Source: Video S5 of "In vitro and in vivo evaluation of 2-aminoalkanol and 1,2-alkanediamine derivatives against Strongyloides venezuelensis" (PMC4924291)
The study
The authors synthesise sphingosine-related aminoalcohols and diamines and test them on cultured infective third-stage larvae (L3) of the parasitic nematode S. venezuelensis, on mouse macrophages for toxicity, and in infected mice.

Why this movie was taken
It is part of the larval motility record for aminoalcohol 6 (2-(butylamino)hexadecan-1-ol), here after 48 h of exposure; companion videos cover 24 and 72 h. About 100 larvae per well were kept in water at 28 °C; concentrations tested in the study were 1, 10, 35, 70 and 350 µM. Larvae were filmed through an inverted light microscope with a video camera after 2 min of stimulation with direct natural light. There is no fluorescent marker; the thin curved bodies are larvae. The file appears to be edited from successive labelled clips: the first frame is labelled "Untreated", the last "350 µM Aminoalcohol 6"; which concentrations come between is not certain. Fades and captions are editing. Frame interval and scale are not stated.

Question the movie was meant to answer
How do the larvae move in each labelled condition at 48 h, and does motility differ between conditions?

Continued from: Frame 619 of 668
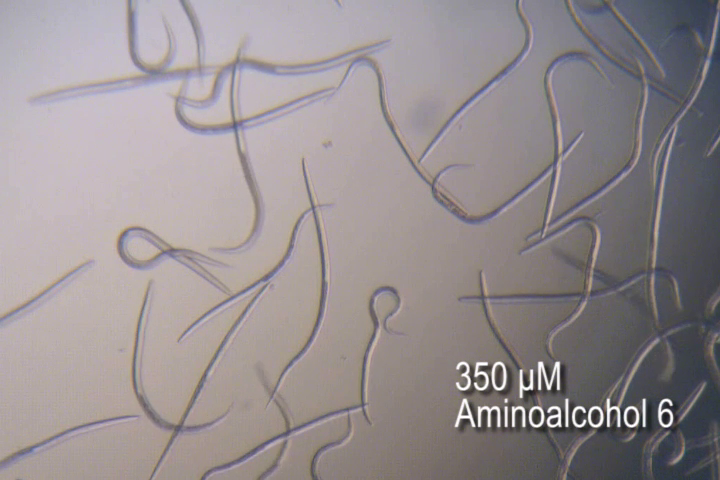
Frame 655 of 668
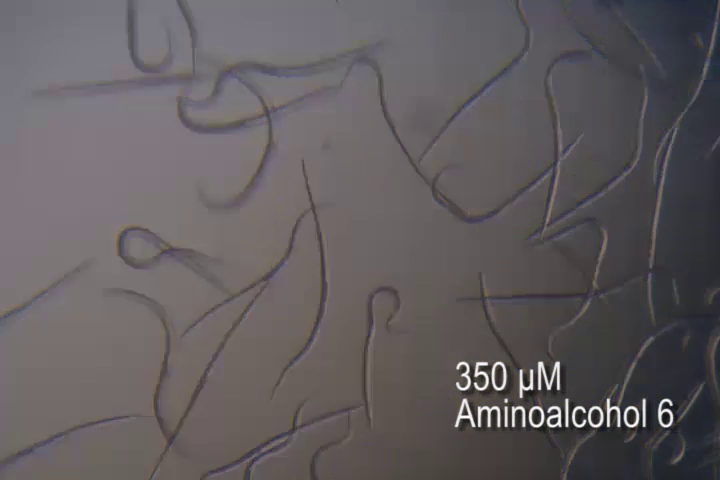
At 350 µM aminoalcohol 6, the few active larvae can still reverse their bends, though slowly. The lower-left larva turns its J into an S as its upper end curls the opposite way. The larva hanging from the upper-left tangle bows its upper half to one side, straightens, then sweeps into a deep C bowed to the other. Such switching fits muscle on opposite sides taking turns, so their motor circuits probably still coordinate. From one deep C to the next, however, the hanging larva takes about 70 frames, roughly three times as long as the dome-to-dome cycle of the control larva right of centre. The partly blurred bottom body draws back until only its curved tip shows, the faint body behind the right-hand hooked larva keeps curving and straightening, and the terminal hook opens further late on.

The crossed loop, central bodies and most hooks stay unchanged as the clip fades, favouring paralysis or death. The highest dose therefore seems to leave fewer larvae moving and to slow those that do, while sparing some coordination; survivors perhaps take up less drug or tolerate more.

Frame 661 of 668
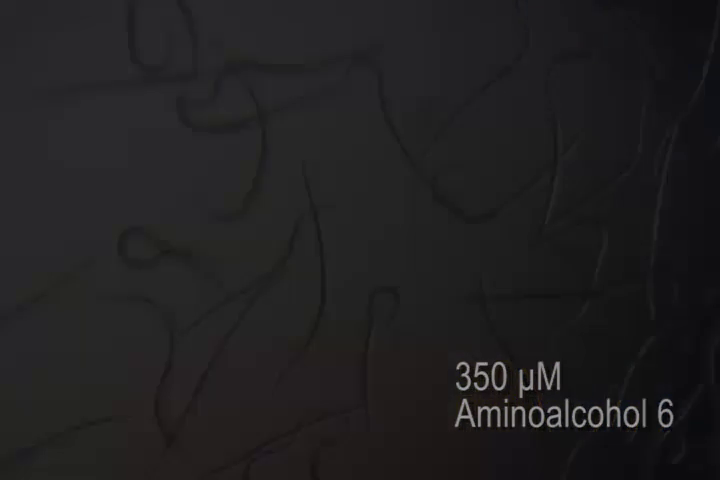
At 350 µM aminoalcohol 6, at least one larva keeps contracting and relaxing its muscle as the clip fades out. The larva hanging from the upper-left tangle opens its deep C: its lower end unhooks and drops into a gentler curve, probably as muscle on the inner side relaxes. The lower-left larva keeps its S but flattens its upper bend slightly, a smaller change that fits weak continuing activity. The crossed loop, the hook near the caption and the central bodies hold their shapes; fainter outlines here reflect only the fade.

Across the movie, every group shown retains some bending at 48 h. The share of larval outline that stays in place through at least nine-tenths of a clip is about 3% in the untreated field, about 40% with edelfosine and with 35 or 70 µM aminoalcohol 6, and about 84% at 350 µM. Stillness therefore rises with treatment and most at the top dose, without a step between 35 and 70 µM and without complete immobilisation. One field per condition cannot give a potency or separate paralysis from death.

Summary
Infective *Strongyloides venezuelensis* larvae swim when muscle on opposite sides of the pressurised body shortens in turn, so sustained bending reports working nerves, muscle and energy supply. All clips show 48 h; the times below are frame numbers, because the frame interval is unknown.

Untreated larvae (55 to about 169) bend and reverse along the whole body, and tight loops open again. With 80 µM edelfosine (about 171–269), active larvae share the field with bodies that tilt or swing without bending. At 35 µM aminoalcohol 6 (about 271–403), one larva winds into a spiral and unwinds while extended neighbours stay still. At 70 µM (about 405–527), one larva reverses from dome to bowl and back every 13 frames or so beside straight, unmoving bodies. At 350 µM (about 529–661), most larvae hold straight, hooked or looped shapes, but a few still bend, at least three of them with reversals, and their postures change more slowly than the control's. Membrane or sphingolipid disturbance could contribute, but the movie does not test mechanism.

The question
The movie answers this partly. The share of larval outline that stays in place through at least nine-tenths of a clip is about 3% untreated, 39% with 80 µM edelfosine, 37% at 35 µM, 42% at 70 µM and 84% at 350 µM. Motility is therefore lowest at 350 µM without complete immobilisation, and the other treated fields do not differ clearly from one another. Fields also vary without drug: in the companion movies the untreated fields at 24 and 72 h are about 27% and 48% stationary by the same measure, so the 48 h control is an unusually active field. The 350 µM fields stay the stillest at 24 and 72 h (about 75% and 93%). Each condition is one short field, with unequal crowding and focus, so these figures describe outlines, not counts of larvae, and cannot give potency or separate rest, paralysis and death.

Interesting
1. Under treatment, vigorous and motionless larvae lie side by side. Larvae may cross a threshold individually, through differences in uptake, age or reserves. With dyes, crossing the *S. venezuelensis* L3 cuticle appears to govern activity [PMC11434980], so uneven uptake is plausible. Still bodies in drug-free fields mean some contrast is not due to drug. Tracking single larvae through the exposure, with drug measurements in sorted active and still larvae, would test it.

2. Survivors at 350 µM seem slowed as well as fewer. The hanging larva takes about 70 frames between deep C-bends (about 577 to 651), against about 23 between domes in a control larva (67–111) and 13 at 70 µM (489–515). Slower muscle, weaker drive or low energy could each explain it. Confidence is moderate, since few larvae could be timed. Stroke rates from many larvae at a known frame rate would test it.

3. Many still larvae at 35 µM are extended, whereas several at 350 µM hold hooks or a closed loop, and hooks or loops also appear at 350 µM in the 24 and 72 h companions. This could mean relaxed versus contracted muscle, or simply the posture at death. Viability dyes and recovery after washing would help.

4. Still larvae are sharper than moving ones at 35 and 350 µM, but not at 70 µM. Immobile larvae may settle, so scoring only the focused plane could overstate drug effect; focus also differs between clips. Filming through the full depth of the well would test it.

